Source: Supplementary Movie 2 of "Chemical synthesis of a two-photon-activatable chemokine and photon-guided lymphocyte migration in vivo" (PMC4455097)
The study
The authors chemically synthesised a caged form of the human chemokine CCL5 (hCCL5), carrying light-sensitive groups on two serines and designed to be inactive until light removes them. They use a two-photon laser to uncage it at chosen places and times, and film mouse T cells in culture and in living tissue.

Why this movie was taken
It is part of the in vitro test of two-photon uncaging with a freely drawn light path. Mouse CD8+ T cells expressing dsRed (red), activated in culture, sit on a dish coated with ICAM-2 in medium containing hCCL5. The cells are untreated as far as stated. The grey image appears to be transmitted light. Single panel. The thin red heart-shaped line is a drawn overlay marking the 720 nm uncaging path, not a structure; uncaging was in sync with imaging at 561 nm. Whether there is a period before uncaging is not stated. The printed clock, read as h:mm:ss, runs from 0:00:00 to 1:00:27. Scale bar 25 µm.

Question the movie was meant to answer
How do the T cells move and where are they located over time, relative to the light path, and do their shape or number in the field change?

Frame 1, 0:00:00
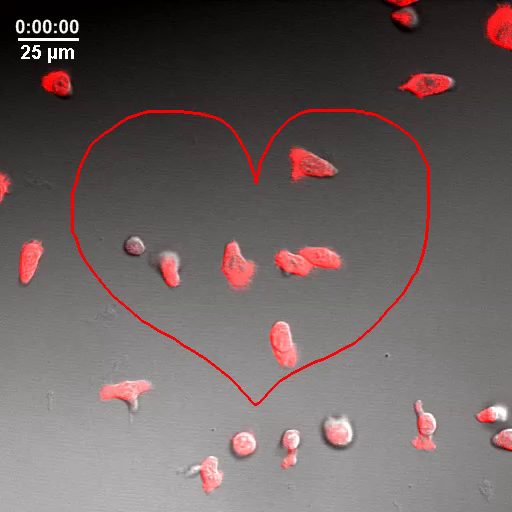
Activated CD8+ T cells are sitting on ICAM-2, which their integrin LFA-1 can bind, giving them traction to crawl. In crawling T cells generally, actin polymerisation pushes out a thin front while myosin II contracts the rear into a tail, the uropod. CCL5 acts on them mainly through CCR5, a Gi-coupled receptor that can bias where the front forms and strengthen integrin adhesion. Here the CCL5 in the medium is caged and designed to be inactive, so two-photon release along the heart-shaped path should create a local source from which chemokine diffuses away. The experiment asks whether the cells read that source and reposition relative to it.

Many cells are already polarised and look motile: one inside the path spreads a broad, fan-like dsRed-filled front ahead of a tapered body, and another outside its lower left flank has a wide front and a narrow trailing tail. Others are rounded, probably weakly attached or resting between bouts of movement. Roughly seven cells lie inside the path and about twice as many outside, with none on the line. Their axes point in different directions, so there is no shared orientation toward the path yet. A single frame cannot show speed, or whether uncaging has begun.

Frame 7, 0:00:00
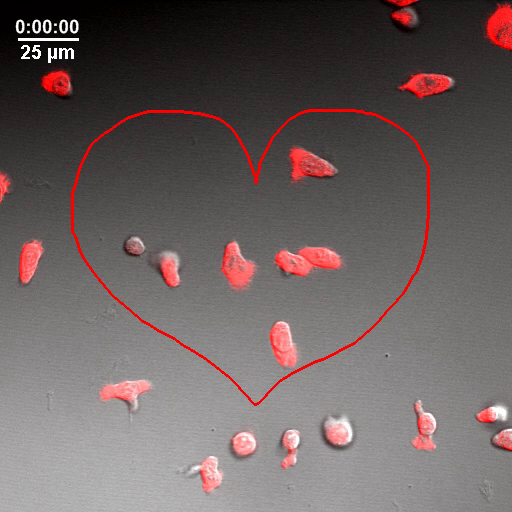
The T cells have not changed: every cell keeps the same outline, position and neighbours, both inside and outside the light path, and the clock still reads 0:00:00. This is the first time point held on screen, so no biological time has passed. The stillness therefore does not mean that the cells are arrested or insensitive to chemokine. Crawling T cells generally remodel their fronts within tens of seconds, so even the fan-shaped cell beside the notch of the heart would be expected to alter its edge if real time were running.

What the frame does fix is the starting state: cells already polarised in mixed directions, with none on the path. Any later gathering along the line can be measured against this.

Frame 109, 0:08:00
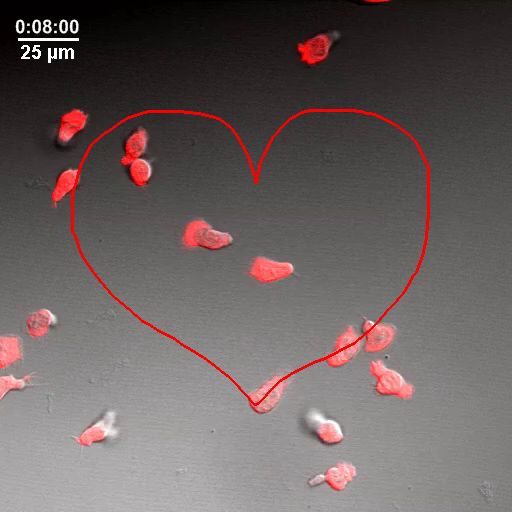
Most of the T cells are now crawling, and their fronts and tails keep being re-formed, as expected when actin protrusion and rear contraction gain traction on ICAM-2. The fan-fronted cell near the notch has crossed the interior, covering about 50 µm net in 8 minutes (roughly 6 µm/min), and now leads with a broad front and trails a narrow rear.

Positions near the light path are starting to change. One central cell has crawled down onto the tip, another cell straddles the lower flank on the right, and a third reached the left flank by about 3 minutes and has stayed beside it. The first visitors did not stay, however: one interior cell crossed the lower right flank within a minute and was outside by 0:02:40, and a small cell from below met the tip at 0:01:46, crawled up just outside the lower left flank and left. A cell from the left also crossed the line and met another inside, and the notch cell headed inward. This could be early attraction to released CCL5, but random crawling explains it equally well, because the upper arcs remain empty and directions are mixed.

The dim, round cell drifted out without polarising, so it was probably barely attached. The count falls from about 22 to 18, at least partly as cells leave the field.

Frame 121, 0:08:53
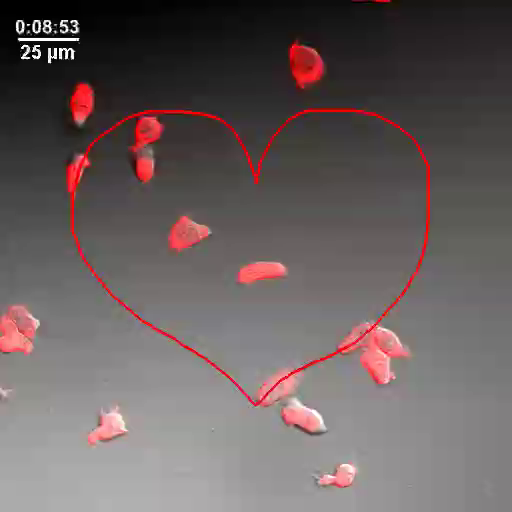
Within 53 seconds, several T cells advance by about half a cell length or more, so their motility machinery is working fast. Displacements of roughly 3–8 µm suggest actin-driven fronts pulling against briefly held ICAM-2 contacts, with the rear retracting in step.

More cells now reach the light path. The left-flank cell has slipped onto the line, the upper cell of the interior pair has climbed almost to the left arc, and the tip cell has shifted along the lower right edge while a neighbour below closed in to touch it. On the right flank, an outside cell moved about 7 µm to join two others. Recruitment from both sides fits CCL5 released along the line steering front formation, though contact between cells could also hold them together.

Not every cell complies: one at the upper left passes outside the path, and another at the far left moves away. The right arc and notch stay empty and the count holds near 18, so attraction remains unproven.

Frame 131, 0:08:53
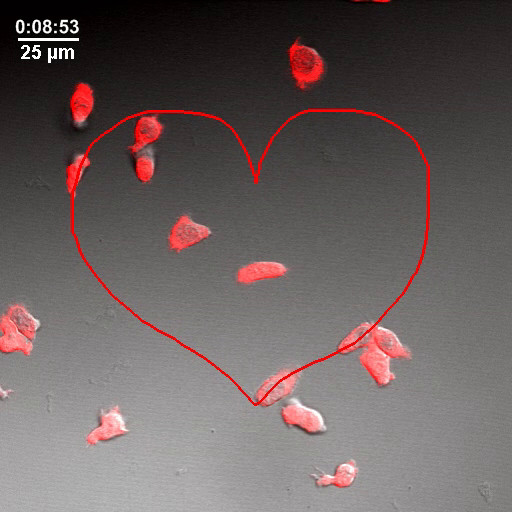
The T cells have not moved: the clock still reads 0:08:53, and all 18 or so keep their positions and contacts. This is the same moment held on screen, so it shows neither arrest nor a chemokine response, and the crisper cell edges come from a sharper image, not from new protrusion.

The held image does show how the cells grip ICAM-2. The cell well below the tip has fine, branched strands at its narrow end, and thin threads extend from one end of the elongated interior cell. These are probably retraction fibres, left where the membrane stays attached as the cell body pulls away, though thin protrusions would look similar.

Three cells overlap the light path, a fourth touches it on the lower right, and four lie fully inside. The cells on the line have not clearly lost dsRed, so nothing visible dates the start of laser exposure, and these approaches could be either basal crawling or an early response to CCL5.

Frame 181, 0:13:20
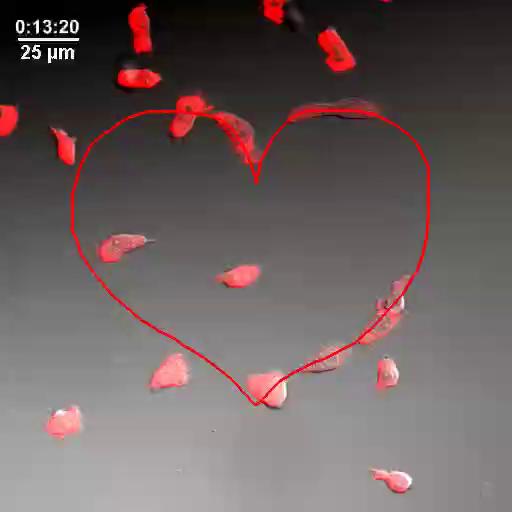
The T cells now accumulate on the light path and many stretch along it, the strongest sign so far that CCL5 released there guides and holds them. Seven overlap the line, up from three, while only two remain fully inside. The cell above the right arc reaches it within a minute, then elongates from about 20 to 35 µm along the curve. As it arrived alone, cell contact cannot explain that capture. The upper interior cell reaches the left arc, slides toward the notch and bends with it; its former partner polarises and follows. On the lower right, the tip cell crawls up along the line.

CCR5 signalling probably biases actin protrusion toward the source and strengthens LFA-1 adhesion, so cells spread lengthwise along it. Laser-induced stress or sticking could also contribute, and the fading dsRed may reflect thinning or bleaching.

Guidance is incomplete: the left-flank cell and one from the right cluster leave the line. With roughly 19–20 cells in the field, redistribution rather than a large influx explains the gathering.

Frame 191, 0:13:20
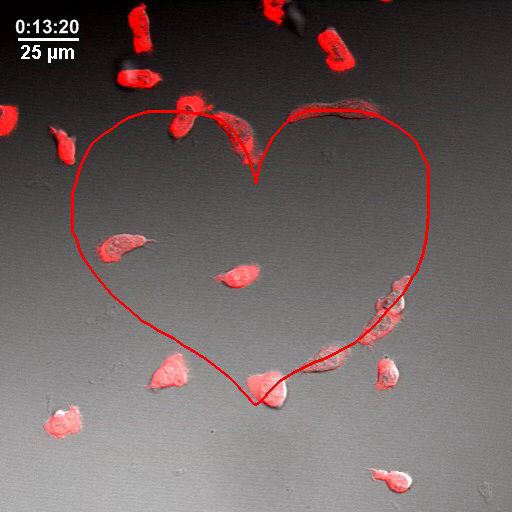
The T cells have not moved: the clock stays at 0:13:20, and the same seven cells overlap the light path with the same shapes and contacts. This is again a held moment, so it adds no evidence about how long cells stay on the line.

The clearer view does show the adhesive state. The interior cell near the left flank has fine spikes around its broad end, facing the path, and a forked thread at its narrow end, consistent with a front heading for the line and a rear trailing retraction fibres. The cell stretched along the right arc looks flat and has weak dsRed, while its unexposed neighbour above is compact and bright. That contrast fits strong spreading on ICAM-2, which puts less dsRed in the optical section, but local bleaching by the uncaging laser would look similar. The tip cell remains bright on the line, so dimming is not uniform.

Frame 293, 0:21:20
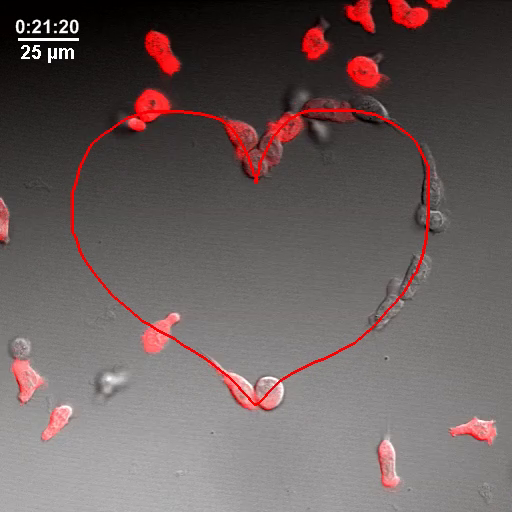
The T cells now collect strongly on the light path: about 16 overlap it, up from seven, and none remains fully inside. An outside cell reaches the lower left flank by 0:15:06, stretches along it and settles at the tip for at least three minutes. Cells from outside land on the right arc and slide into the notch, where four now crowd. Others travel up the right flank. This fits CCL5 probably steering fronts and holding adhesion, with extra ligand where two arms of the path converge, though contact may help. Arrivals raise the field count to about 30.

Capture stays incomplete, as one interior cell crosses the left flank and keeps going.

A bright newcomer to the right flank loses more than 80% of its dsRed within 53 seconds of reaching the line, and rounded cells there are also dark. The cell from the lower left flank, by contrast, stays strongly labelled through about six minutes on the line. Local bleaching therefore explains the dimming better than the spreading I suggested, and the two flanks may not receive the same light dose. The rounding, including at the tip, could reflect photodamage or crowding.

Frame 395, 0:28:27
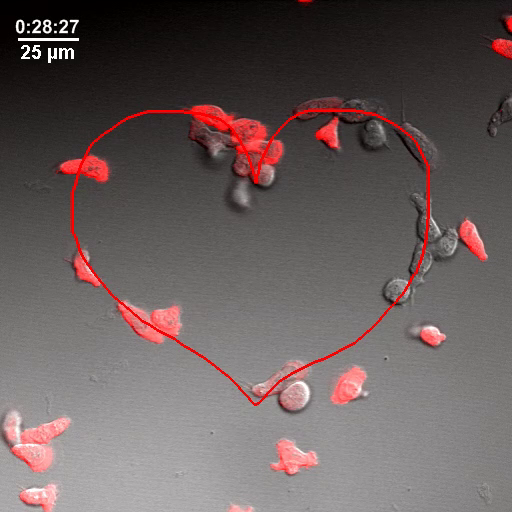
The T cells are still being drawn to the light path, now on its previously sparse left side too. Three cells file along the left arc into the notch, joining a cluster that has grown to about seven or eight, while cells from outside settle on the left flank and another is just crossing above it. About 18 now overlap the line, and arrivals lift the field count to about 35. Landing on stretches without neighbours argues against cell contact alone and fits CCL5 released all along the path.

Capture is reversible. A cell without visible dsRed leaves the right flank by 0:24:00 and crawls, polarised, to the field's edge, so dsRed loss need not mean death. Cells on the left arc stay bright for minutes, so bleaching is uneven along the path.

Near the notch, some cell bodies blur while one end stays in focus, probably because crowding lifts them off ICAM-2. The round cell at the tip remains round, displaced just outside the line, so proximity to the source does not ensure polarisation.

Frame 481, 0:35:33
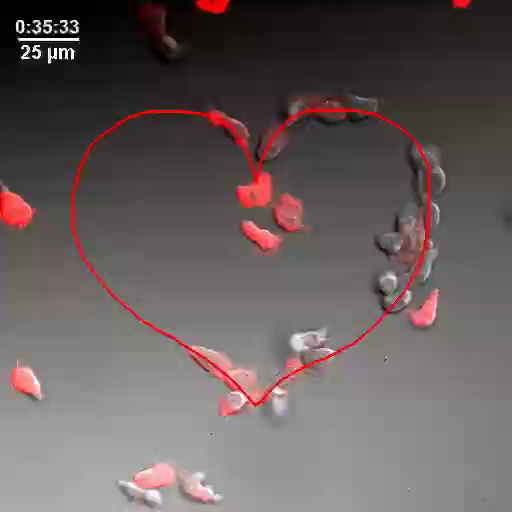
The T cells keep arriving, but they now redistribute along the light path, collecting at the tip and down the right side while the left arc, left flank and notch empty. The pair on the lower left flank slides along the line to the tip, staying stretched along it, and the other left-flank cell crawls off outward.

The notch cluster breaks up. One cell leads its front into the interior, a dim one crawls away above, and others slide up the right arm onto the arc, leaving about two on the arms beside the notch. CCR5 desensitisation or crowding may explain this, and it weakens my idea that converging arms hold cells by concentrating CCL5.

One bright cell that crossed the upper left flank migrates almost straight across the interior to the notch, about 65–70 µm in 7 minutes, as if following a gradient, though persistent random crawling could do the same. Another crosses the lower right line without stopping and also ends near the notch. A newcomer on the right flank also appears to dim soon after arrival, again consistent with local bleaching.

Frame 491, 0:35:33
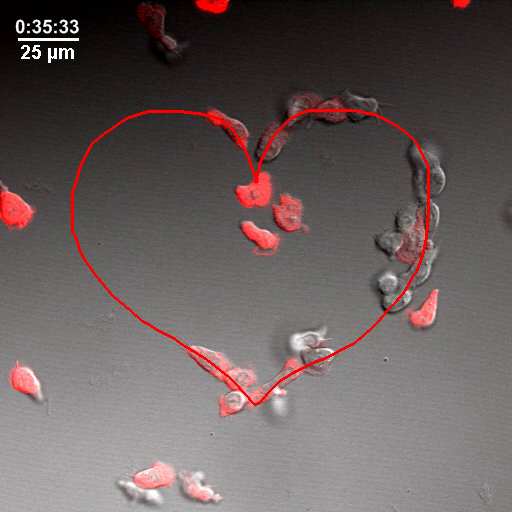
The T cells have not moved: the clock still reads 0:35:33 and every cell keeps its position and contacts, so this held moment says nothing more about how long cells stay on the light path.

The sharper view does show how they grip and probe. The lower of the two cells fully inside, below the notch, has a thin, dsRed-rimmed loop at its lower end. The cell has been travelling with its opposite, blunt end ahead, so the loop is probably rear membrane still stuck to ICAM-2 as the body moves on, though a side ruffle would look similar. Its neighbour has a spiky margin, and the darkest cell on the right arc extends fine threads, either retraction fibres or filopodia.

On the lower right flank, one cell stretches a slender process down to the tip, supporting adhesion along the path. Cells just inside the notch are bright while most on the right arc and flank are dim or dark, again consistent with local bleaching, though it cannot separate dose from time spent there.

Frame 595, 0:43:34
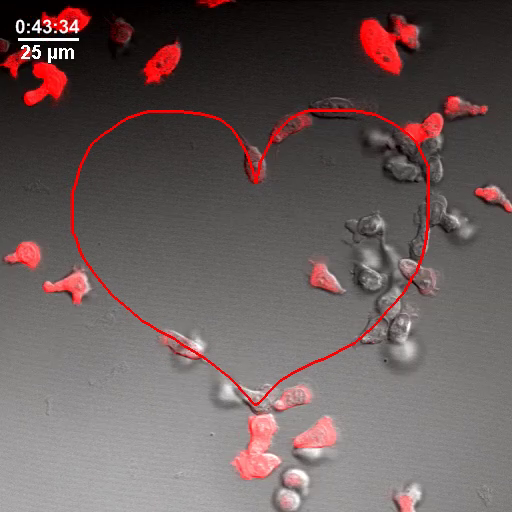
The T cells keep being recruited, but they keep crawling once on the light path, so it acts more as a track than a trap. The right-arc group slides in file around to the right shoulder, some 40 µm in about 7 minutes, and bunches there. CCR5 signalling probably keeps adhesion and protrusion aligned with the line while actin drives movement.

The three bright cells by the notch part ways. One enters the notch and climbs the right arm, one crosses about 60 µm to the right flank, and one leaves through the upper left arc. The notch thins further, so the idea that converging arms concentrate CCL5 and hold cells there looks weaker still.

The first two lose dsRed after reaching the line, while a cell that crosses the lower right flank quickly stays bright inside. Bleaching thus seems to depend on time spent there. Several dark cells now sit up to 20–25 µm inside the right flank, perhaps from desensitisation, crowding or photodamage. Arrivals raise the field count to roughly 45–50, yet most of the left side remains empty.

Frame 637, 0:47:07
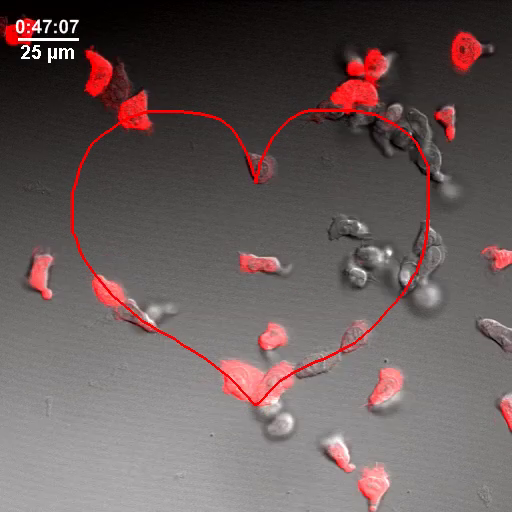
The T cells keep homing to the light path, now reaching its left side again, and several steer themselves back onto it. The clearest case comes from outside the left flank: its broad front meets the line at 0:44:27, it edges inside, then turns and by 0:47:07 lies stretched along the line with no neighbour guiding the first contact. This fits CCR5 signalling repeatedly re-aiming actin protrusion toward locally released CCL5, although a chance turn is possible.

Two bright cells climb from below and spread together over the tip, while two others file up the lower right flank, the leader losing dsRed over about 35 µm. The right-shoulder bunch loosens into a chain along the arc, where a bright arrival flattens against it. Another reaches the upper left arc with two cells approaching behind.

Escape continues: a dim cell crawls about 35 µm outward from the right flank, and a bright interior cell moves away from that flank. The dark interior group still sits off the line, so local CCL5 does not gather every cell.

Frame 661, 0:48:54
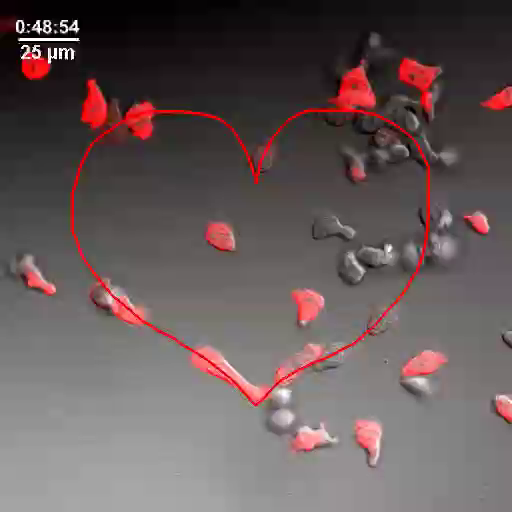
The T cells are using the light path as a track. The two cells spread over the tip part, one stretching about 35 µm up the left arm and the other turning up the right behind two dim cells that also advance. This fits CCR5 signalling keeping actin protrusion and LFA-1 adhesion aligned with locally released CCL5. Contact alone explains it poorly, since the pair separates yet both cells stay on the line. On the left flank a bright cell slides about 12 µm past its dark neighbour, still along the path.

Recruitment continues: one cell covers roughly 20 µm toward the right arc, another climbs toward the tip, and the dim follower at the upper left reaches the line. Meanwhile, two bright interior cells each move nearly 20 µm without reaching it. A dark cell above the right arc shifts and drops out of focus, so it is probably lifting off ICAM-2 rather than crawling away.

One dark interior cell now shows a broad front and narrow tail and has shifted slightly, so photodamage has not abolished its polarity. Several right-flank cells look rounded, but this frame is too soft to tell detachment from blur.

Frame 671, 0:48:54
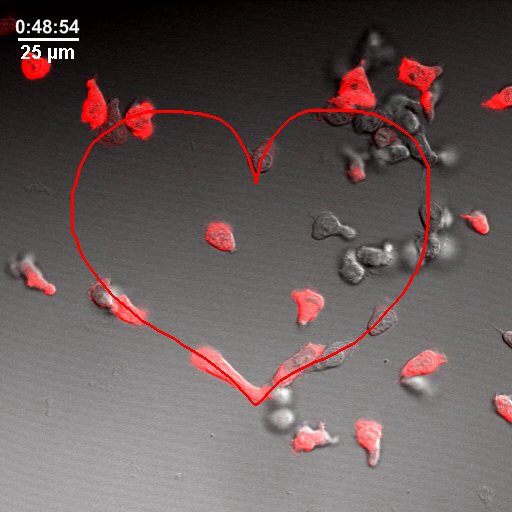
The T cells have not moved: the clock still reads 0:48:54 and all of them keep their positions and contacts, so this held moment adds nothing about migration or how long cells stay on the light path.

The sharper view does show how they are attached, which the last note could not settle. On the right flank, two dark cells lie in focus on the line, while the rounded ones beside them stay blurred, as do the two just outside the tip. The blurred cells are therefore probably lifted off ICAM-2, by crowding or weakened adhesion. A fine thread runs along the line from the right-shoulder group to the flank, probably a retraction fibre left by a cell that crawled along the path. The dark cells on the lower right keep smooth, intact outlines, so dsRed loss again need not mean death. At the upper left, the dim cell's broad end overlaps the line with its narrow end outside, consistent with a front-first arrival.

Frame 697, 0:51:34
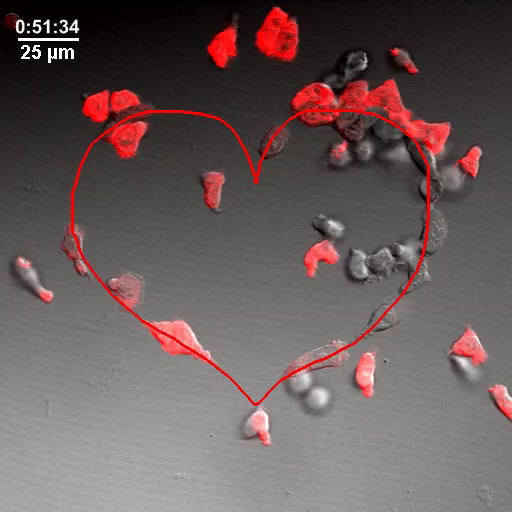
The T cells are converging on the upper arcs from outside while those already on the light path keep crawling along it. One bright cell covers about 30 µm from beyond the right shoulder, at over 10 µm/min, and stops with its broad side on the arc; others press in beside it. At the upper left, another travels a similar distance to join a group around the arc. This fits CCR5-guided protrusion toward released CCL5, though cell contact may help hold such groups.

On the lower right, two dark cells file 20–25 µm up the flank, so cells that have lost dsRed can still crawl briskly, which argues against general photodamage. Behind them, the cell from the tip fades as it advances, while recent arrivals on the right arc remain bright, again consistent with time-dependent bleaching. On the left, one dim cell climbs the flank, and the former tip cell moves up too, leaving the tip vacant.

Guidance remains incomplete: a small cell leaves the right shoulder outward, and two bright interior cells move about 20 µm without reaching the line.

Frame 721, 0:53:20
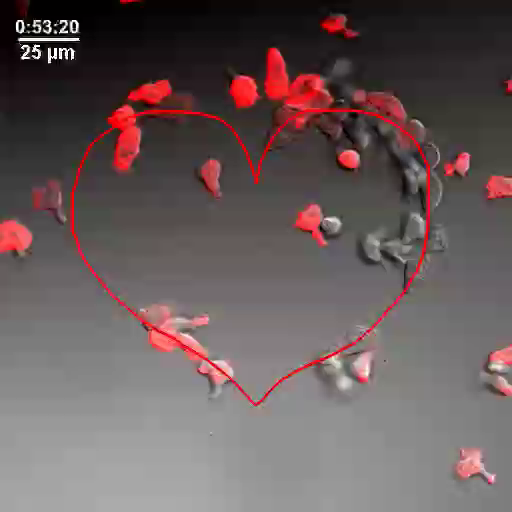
The T cells keep homing to the light path and then steering along it. The clearest case is the cell below the tip: it reaches the tip by 0:52:27, then turns up the left arm to contact the cells there, covering about 29 µm (roughly 16 µm/min). The dim cell higher on that flank slides down to meet the same group, so the path guides movement in both directions. This fits local CCL5 re-aiming actin protrusion without setting one direction of travel.

Bright cells from above descend 15–20 µm toward the right arc, one group merging with cells already there. The shoulder arrivals that looked bright at 0:51:34 have dimmed markedly, so dsRed is lost within a minute or two, consistent with bleaching. Dark cells still climb the right flank, so they remain motile.

Escape also continues: the dim left-flank cell leads its broad front outward, ending with only its tail near the line, and the small cell beyond the right shoulder speeds about 30 µm farther away. Capture remains brief and incomplete.

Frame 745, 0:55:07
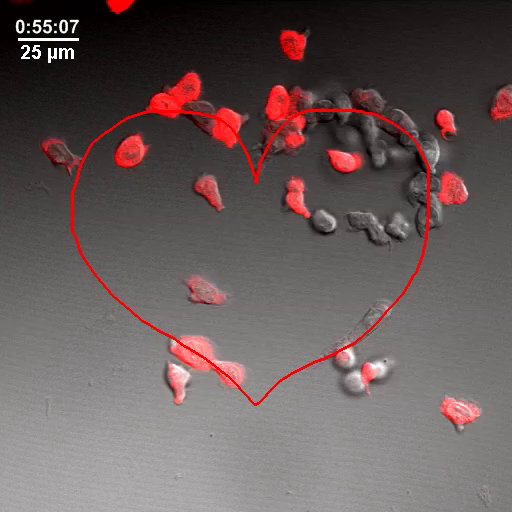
The T cells are still being guided along the light path, but they also turn off it, so each contact holds them only briefly. One bright cell descends about 16 µm onto the left arc, while two others at the upper left, one bright and one dim, slide along the arc toward the notch. This fits local CCL5 continually re-aiming actin protrusion. On the right, another covers roughly 19 µm to reach the flank and is still bright on arrival.

The lower-left group splits: two cells slide down the line toward the tip, one crawls about 20 µm into the interior, and the recent arrival from the tip leaves outward. The dim left-flank cell I described as escaping instead crawls up just outside the line, its narrow rear still near it.

The dark right-flank cells shift upward, some into the interior, emptying the flank below. One dark cell stretches nearly 30 µm along the lower right, so dsRed loss has not stopped spreading, though its neighbours are rounded.

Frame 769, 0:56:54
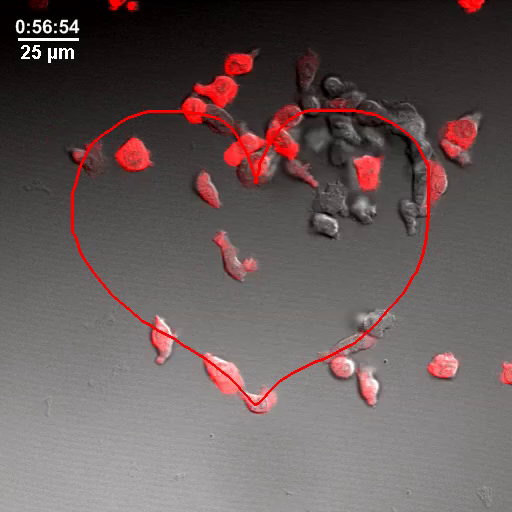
The T cells are packing back into the notch, because several reach it along the path and stay in contact. A bright cell on the left arc first stretches down the line, then shortens as it joins the cluster, while bright cells on the right arm realign along the line. This partly revives the idea that converging arms concentrate CCL5, though contact could also hold them.

The two lower-left cells slide 15–18 µm, one reaching the tip. The cell I described as leaving there turns back and crosses the line, and the dim left-flank cell also returns onto it. Such reversals are what repeated re-aiming of protrusion by local ligand would produce, although chance turns remain possible.

A bright cell flattens against the right flank and dims, consistent with bleaching. Nearby, a dark interior cell spreads with a ruffled edge, so it keeps its adhesion and protrusive machinery. Capture remains incomplete: another interior cell crawls about 19 µm away from the lower left flank.

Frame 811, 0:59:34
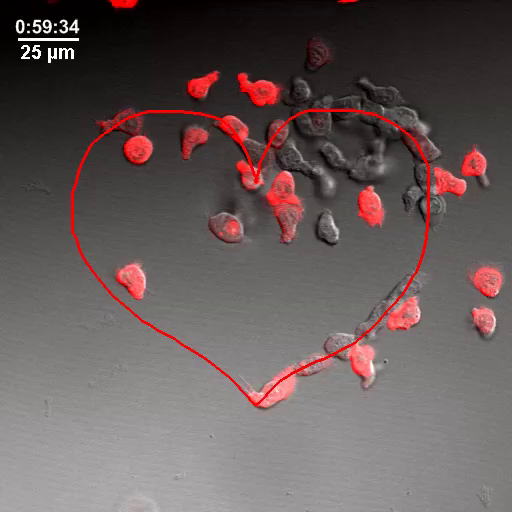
The T cells now run along the light path as a file, most clearly at the tip. The cell stretched along the lower left arm reaches the tip by 0:57:47, rounds it and by 0:59:34 extends up the right arm behind dimmer cells strung along the line. Turning this sharp corner fits local CCL5 re-aiming actin protrusion, though the cells ahead could also guide it. Outside cells approach the same flank, one covering about 27 µm. On the left arc, two cells slide toward the notch, while a dim one climbs roughly 20 µm along the upper left flank.

The notch cluster breaks up again: one dim cell, with a compact dsRed-bright body in or on it, moves about 26 µm into the interior and a bright one moves inward to touch another. A further bright cell, spread over the notch at 0:58:41, has shrunk to a small, lobed form, perhaps detaching or injured. This dispersal undercuts the convergence idea I partly revived. The lower-left cell also runs inward, just off the line.

Another right-flank arrival dims within about a minute, consistent with bleaching.

